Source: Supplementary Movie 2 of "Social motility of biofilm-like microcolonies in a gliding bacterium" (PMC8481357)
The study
The authors grow the soil bacterium Flavobacterium johnsoniae, a rod that moves by gliding, in 2 µl microdrops (2 mm across) on glass under oil, and examine the multicellular groups (microcolonies) it forms, using imaging, mutants, inhibitors and simulation.

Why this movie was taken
To look for extracellular polysaccharide (EPS) in microcolonies. The strain is fjoh_0352, a transposon mutant in a wzz homolog predicted to act in making the O-antigen of lipopolysaccharide. At 12 h of culture, fluorescent Concanavalin A (ConA, shown red), a lectin that binds α-mannopyranosyl and α-glucopyranosyl residues, was added; imaging followed 30 min later without washing, at 60×. This is a z-stack from bottom to top, so successive frames are focal planes, not time points. The film opens as a split screen, bright-field left and ConA fluorescence right; it ends with one panel that appears to overlay the two. Plane spacing is not given and no scale bar is visible in the frames seen.

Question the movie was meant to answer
Is there ConA signal in or around the bacteria, and how is it distributed relative to the cells at different depths?

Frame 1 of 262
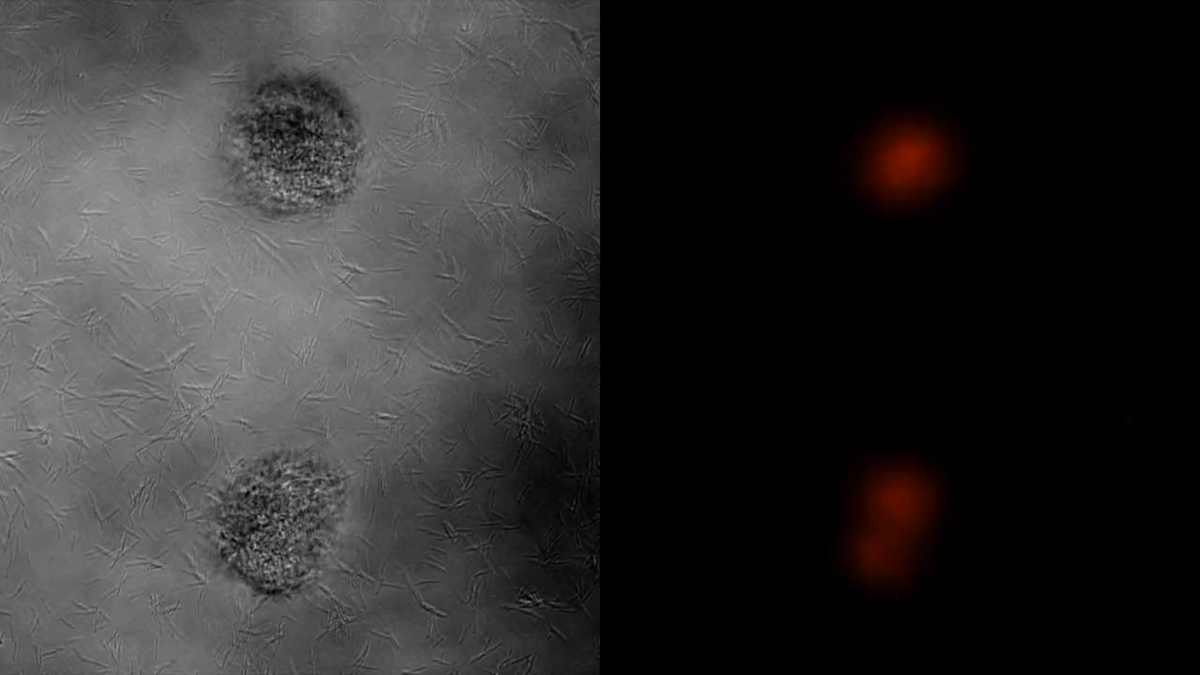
Two populations of one *Flavobacterium johnsoniae* mutant share the glass: a sparse carpet of separate rods and small crossing clusters, and two dense, rounded microcolonies in which cells are packed too tightly to tell apart. In other work, this species glides by using proton-driven motors to carry adhesins such as SprB along the cell surface [PMC8986121], so cells can travel over glass and meet one another. What holds them in a microcolony could be surface adhesins, secreted polysaccharide or both. The disrupted wzz homolog is predicted to act in making O-antigen, so the mutation may alter the sugars on the outer membrane.

ConA probes for accessible mannosyl and glucosyl residues. At this lowest plane nearly all its signal lies in the two microcolonies, as a single lobe in one and two lobes in the other; the only other trace is a very faint dot at the hub of one small rosette of rods. Separate rods show none, so sugar seems concentrated where cells gather. Yet the unwashed lectin gives no background here, so the display has been cut to black, and a weak coat on single cells would be lost too. Inside the colonies the signal is smaller than the cell mass and blurred, so its source probably lies higher up. EPS is the likely candidate, but ConA could also bind other glycans or debris from dead cells.

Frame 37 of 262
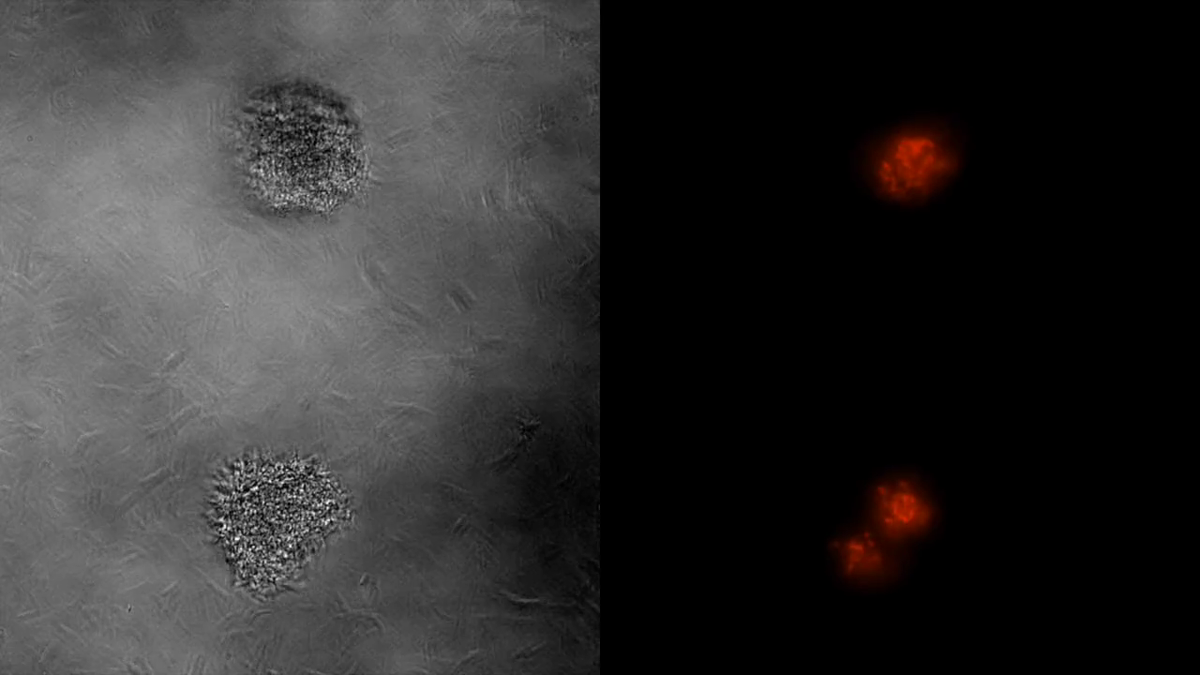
The microcolonies rise off the glass as three-dimensional cell masses, and their ConA-binding material lies within them as patchy deposits. The rods on the glass come into sharpest focus just after the start and then blur, while both colonies remain densely packed and the diffuse ConA glow resolves into bright grains and short strands. This supports the earlier guess that the source sits above the lowest plane; the sharpening reflects depth, not new secretion.

In the two-lobed colony the lobes become nearly separate deposits. Specks in the smaller one sharpen first and the larger one resolves higher up, so they begin at different heights. Cells around both patches, including rods jutting from the edge, show no detectable signal. Lectin kept out by tight packing would favour the rim, so the sugars are probably concentrated locally inside.

The small rosette on the glass repeats this plan in miniature. Its rods radiate from a faint ConA dot, which is brightest just where the rods are in focus and is gone a few planes higher. It is about ten times dimmer than the colony deposits. It may be a young microcolony around its first EPS, though cells clinging to glycan-rich debris or a lectin clump would look the same.

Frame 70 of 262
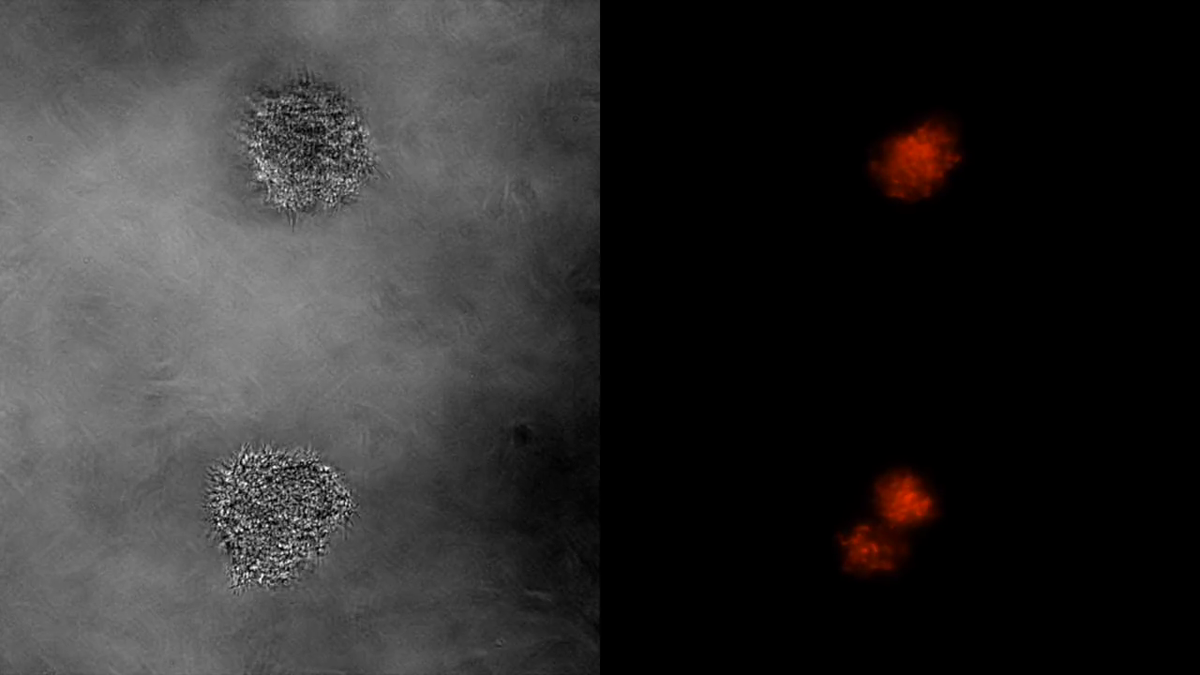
The microcolonies keep their dense cell packing well above the glass, and their ConA-binding material continues upward with them as thick deposits rather than a thin layer at one height. The carpet of rods has faded almost completely from focus, while rods at both colony rims are now resolved, many pointing outward like bristles. These rim cells still show no detectable ConA signal.

The deposits do not all look alike. The single-lobed colony's deposit and the larger of the paired ones fill in to lumpy masses with sharper, ragged edges, though haze from neighbouring planes may close some gaps. The smaller of the pair becomes broader and better defined but stays a loose set of separate grains and strands. Matrix threaded between cells at different densities would look like this.

The two adjoining deposits remain inside one cell mass. Two groups that merged, each bringing its own matrix, could explain that, as could two local sites of secretion; a z-stack cannot distinguish them. Persistence through depth makes a few stray lectin clumps less likely, but glycan-rich debris remains possible.

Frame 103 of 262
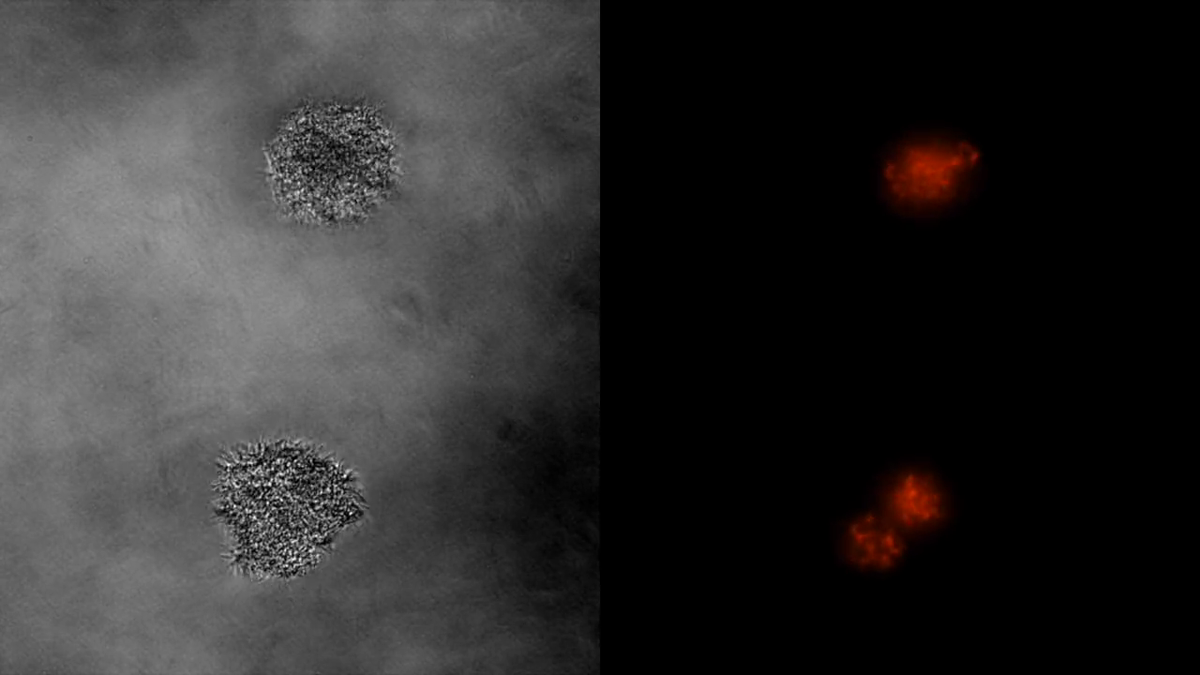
Higher in the microcolonies, the cells remain tightly packed and the ConA-binding material shows its structure unevenly. In the two-lobed colony, the smaller deposit, already granular, now shows its clearest dim gaps between coarse bright grains, while the larger keeps a dense lumpy texture. In the single-lobed colony, the deposit's interior blurs as a small loop sharpens at one edge, still inside the cell mass. Matrix wrapped around unlabelled cells could produce the gaps and the loop, but cells cannot be matched to them, and a glycan-rich membrane remnant could also form a ring. All three deposits are somewhat dimmer here, which need not mean less EPS, because thick cell layers weaken the light.

The single-lobed colony and its deposit shift sideways together by about a seventh of the colony's width, while the two-lobed colony moves only about a third as far. Stage drift alone would not explain this difference: the colony may lean, or gliding cells may have moved it while the stack was recorded. Its deposit travels with the cells, consistent with material held inside.

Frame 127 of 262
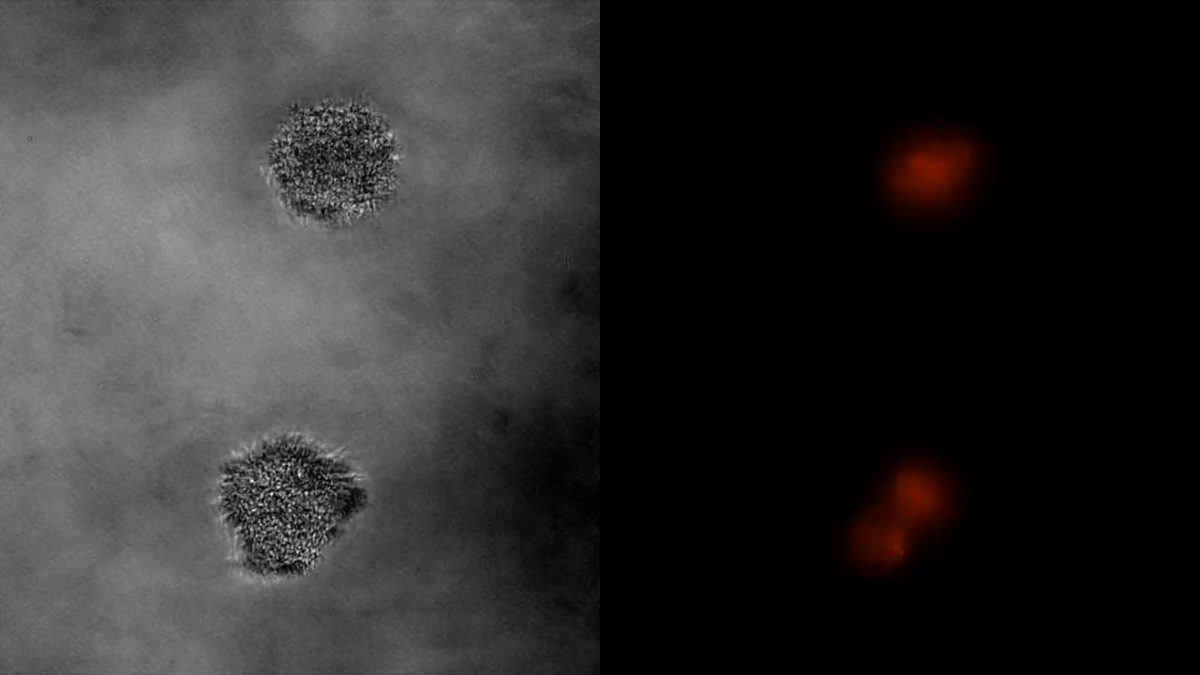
Cells of both microcolonies extend above most of the ConA-binding material, so they appear to cover the sugar-rich deposits from above. Cell texture stays sharp at this height while the deposits lose their grains and fade into haze. The rim of the single-lobed colony is still crisp, but that of the two-lobed colony has begun to soften. Rim rods still show no detectable lectin signal. Both masses are still nearly full width, so the stack stops short of the colony tops and the thickness of this covering is unknown.

The deposits end at different heights. In the two-lobed colony, the larger deposit blurs first and the smaller keeps its grains longer, with a small speck still crisp now. In the single-lobed colony, the loop at the deposit's edge also disappears into blur. Scattering by the cells below probably dims the signal, but the crisp speck shows that fine detail can still be resolved, at least there.

Poor lectin penetration would favour labelling near the exposed surface, so its scarcity at the visible rims further supports sugars concentrated inside, probably as EPS between cells. Dead-cell glycans remain possible, and a focus offset between the two channels could exaggerate the covering layer.

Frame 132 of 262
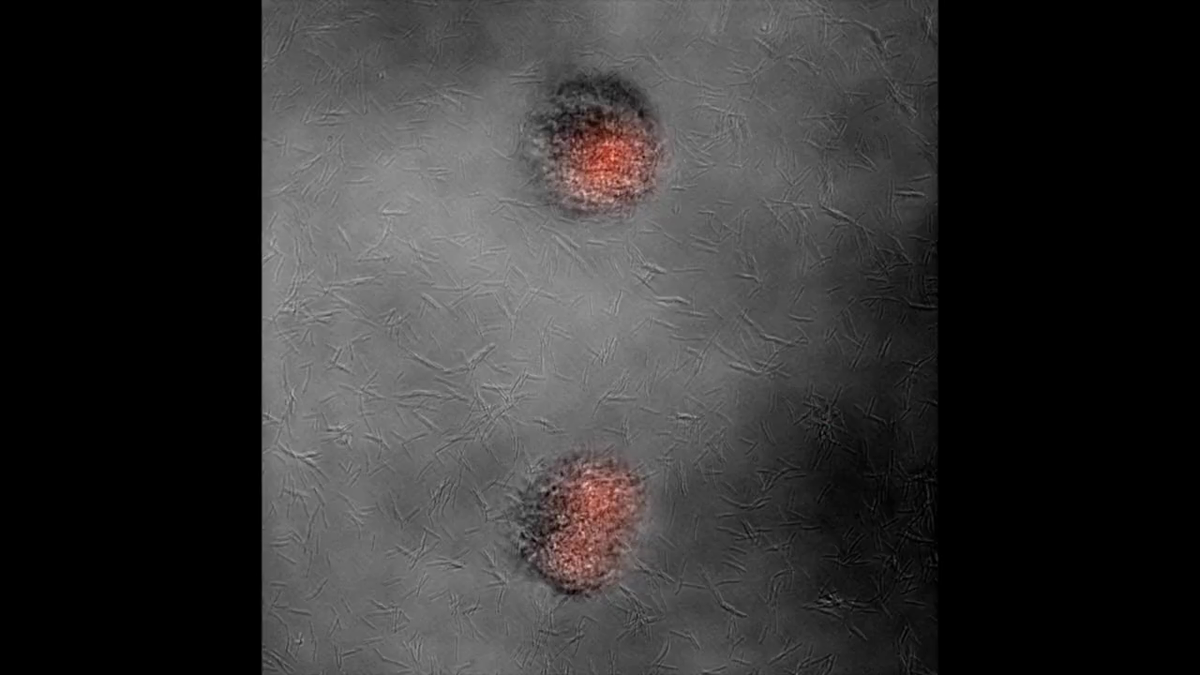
Nothing has happened to the microcolonies here: the film has returned to the glass and now overlays ConA on the bright-field. These are the same planes shown again, so the rods that reappear sharply are the original surface carpet, not new arrivals, and the overlay adds registration but no independent evidence.

The overlay shows that the sugar-rich material occupies part of each cell mass and sits off-centre. In the single-lobed colony, densely packed cells along one flank lack obvious ConA signal, while the deposit extends close to the opposite edge. In the two-lobed colony, both lobes lie along one side and leave a broad unlabelled flank.

Uneven secretion or retention of EPS could produce this asymmetry, but a leaning colony whose signal blurs down from higher planes could too. The separate rods still show no detectable ConA signal; the faint dot at the rosette's hub is the exception, and it falls where the radiating rods meet. The fine speckle inside the colony signal is largely cell texture, so it does not show that individual cells are coated.

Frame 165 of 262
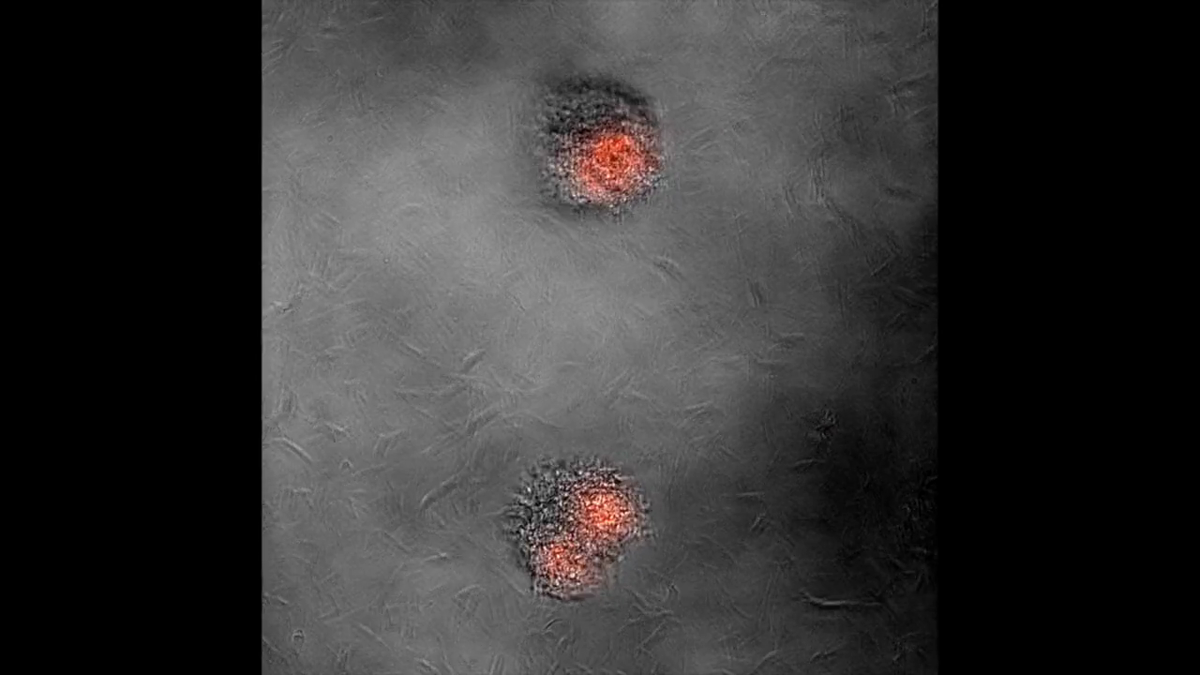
The sugar-rich material in each microcolony is truly off-centre. As focus climbs from the glass, the ConA haze tightens into grainy deposits that stay on the same side of the cell mass, so blur from above cannot explain all of the asymmetry noted before. Much of the broad labelling near the base was out-of-focus light.

In the two-lobed colony, the deposits separate, with largely unlabelled cells between them and across the opposite flank. Each deposit fills its own bulge, and the colony outline is notched between them, which modestly favours two merged groups over two secretion sites in one mass. In the authors' companion film of this same strain (Supplementary Movie 10), two microcolonies do meet and fuse into one. In the single-lobed colony, the deposit develops a dimmer centre, as a matrix around unlabelled cells might.

On the glass, the rosette keeps its faint ConA dot where its rods converge for a few planes, then loses it as focus passes above. Other clusters persist while nearby rods change arrangement, probably because cells glided during acquisition. Sugar thus appears at the hub of one small group as well as inside large ones. EPS gathered between cells fits both, though dead-cell glycans remain possible.

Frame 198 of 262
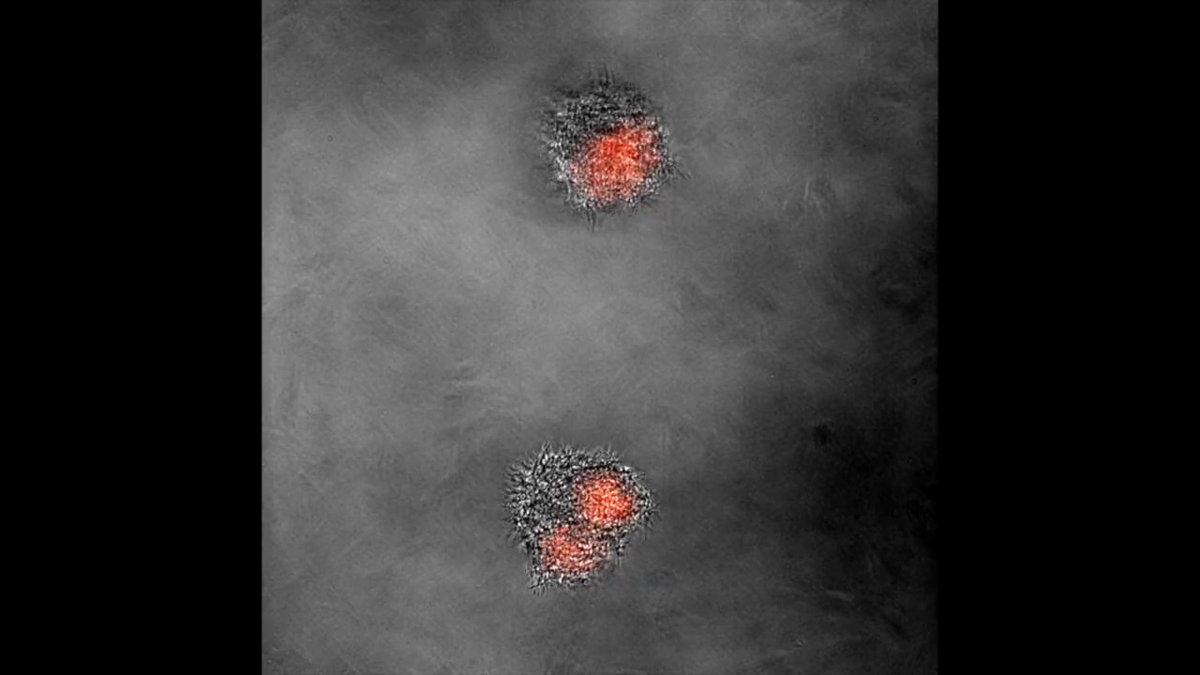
At mid-height, unlabelled cells enclose the ConA-binding deposits more completely than they seemed to near the glass. Rim rods now sharpen into outward-pointing bristles, and in the two-lobed colony they extend beyond both deposits, thinly on the side where the deposits lie and broadly on the opposite flank. "Off-centre cores" therefore describes this level better than an open-sided deposit, though bright-field contrast comes partly from neighbouring planes.

The two deposits remain distinct as the surface carpet fades, so their separation persists through depth; merger still fits, but is unproven. In the single-lobed colony, the dim centre gives way to a fuller, obliquely elongated mass, so that gap was local in height or is hidden by haze.

The rosette on the glass blurs to a dark spot without ConA signal, as expected now that focus has left its hub; this does not mean that the cluster lacks the sugar. With its faint dot below and the thick deposits here, sugar probably increases with group size, although one small cluster is weak evidence.

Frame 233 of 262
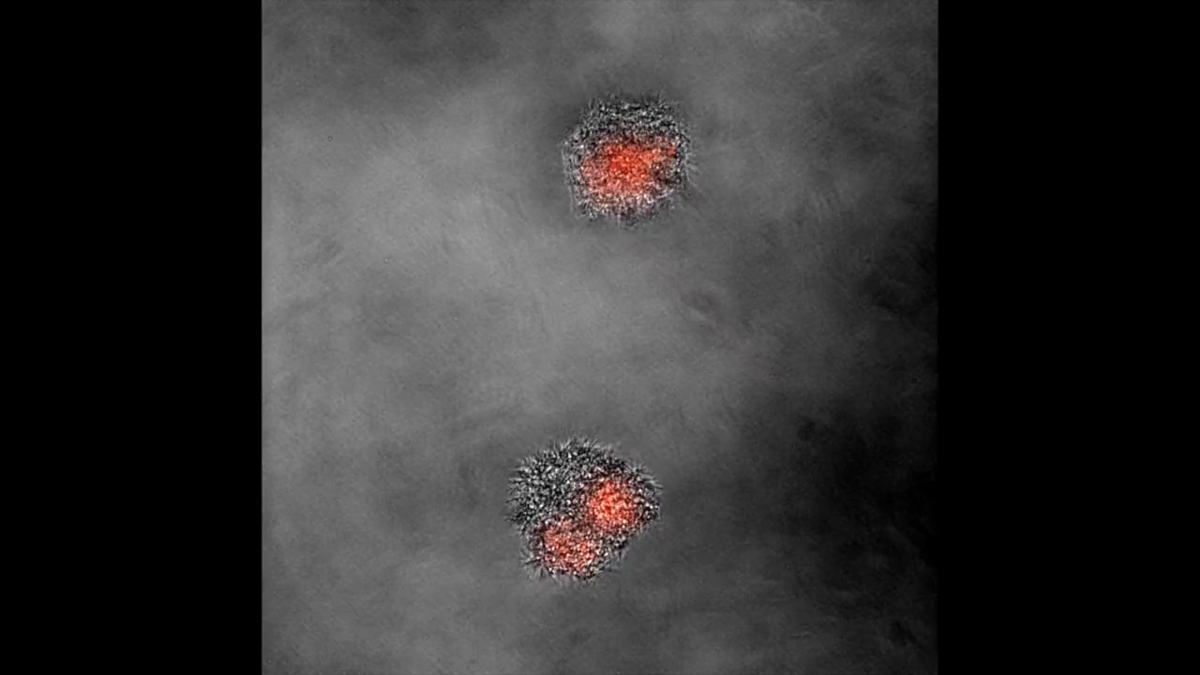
Each microcolony keeps its sugar-rich deposit inside its cells, even as the replayed planes show the single-lobed colony shifting sideways again. It moves by roughly a tenth of its width while the two-lobed colony barely moves. The lower planes show little of this; most comes over the last few, where each successive plane adds a little. A bent or leaning colony could give that profile as well as real movement during acquisition, so its shape does not decide between them. Movement is plausible: in other work these microcolonies are self-propelled, carried by basal cells attached to the surface by one pole [PMC10936215]. The deposit travels with the cells, as expected if cells and matrix are mechanically linked.

Its oblique mass becomes broader, with an arm, the loop seen in the fluorescence view, reaching toward one rim beside a dark, unlabelled indentation. This uneven edge suggests matrix extending between cell groups rather than a sealed core, though no cell can be matched to it. In the two-lobed colony, the deposits stay separate and the smaller again resolves into bright grains around dim gaps. Bristling rim cells still show no detectable ConA signal. EPS held locally fits best; dead-cell glycans remain possible.

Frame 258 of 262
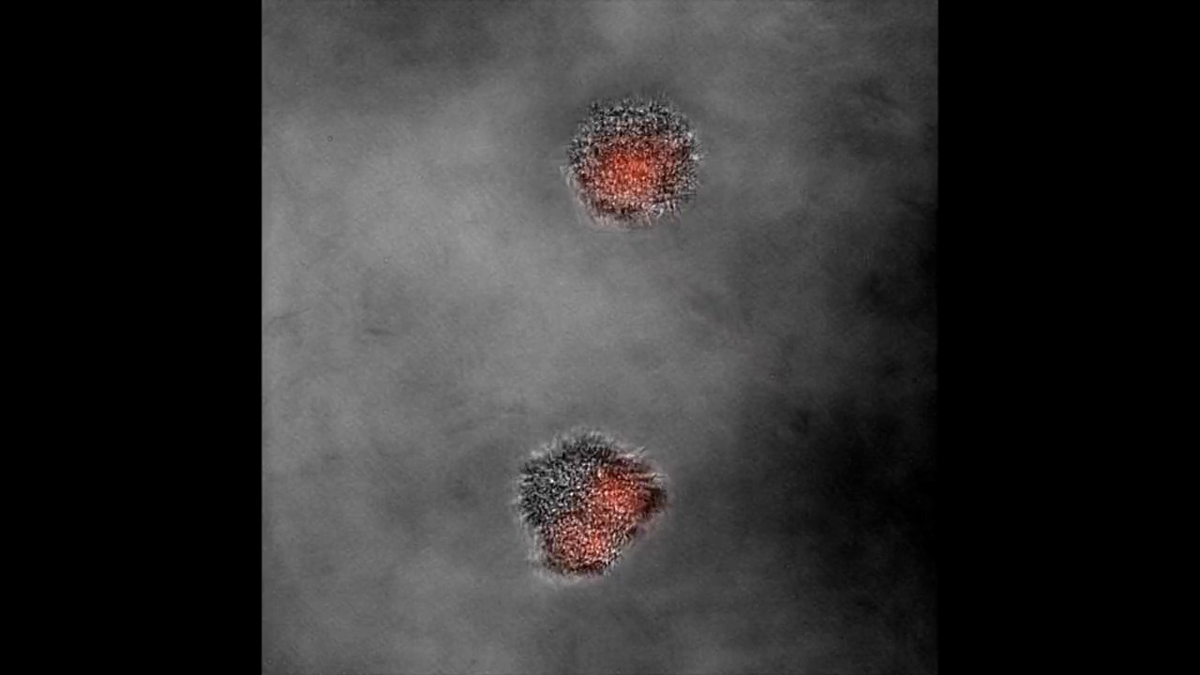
At the highest plane recorded, unlabelled cells again lie over the sugar-rich deposits. Cell texture stays sharp across both masses, while the ConA grains dim and blur, so most of the lectin-binding material lies below this plane. Both masses are still nearly full width, so their tops were not reached. The two-lobed colony's rim softens and roughly parallel rods come into view along one edge, probably cells curving over the shoulder of the mass.

The single-lobed deposit loses its arm and indentation, so that uneven edge was limited to certain heights. The paired deposits now run together as haze, which is probably overlapping blur rather than a real bridge.

Through the stack, ConA marks off-centre internal deposits in both colonies and, faintly, the hub of one rosette on the glass, with no detectable signal on rim rods or separate rods. EPS retained among cells fits best and could help hold them together; in other work *F. johnsoniae* microcolonies are described as having an EPS core [PMC10936215]. Because ConA also binds other glycans, including any from dead cells, and no non-mutant colony is shown, the movie alone cannot prove EPS or a wzz effect.

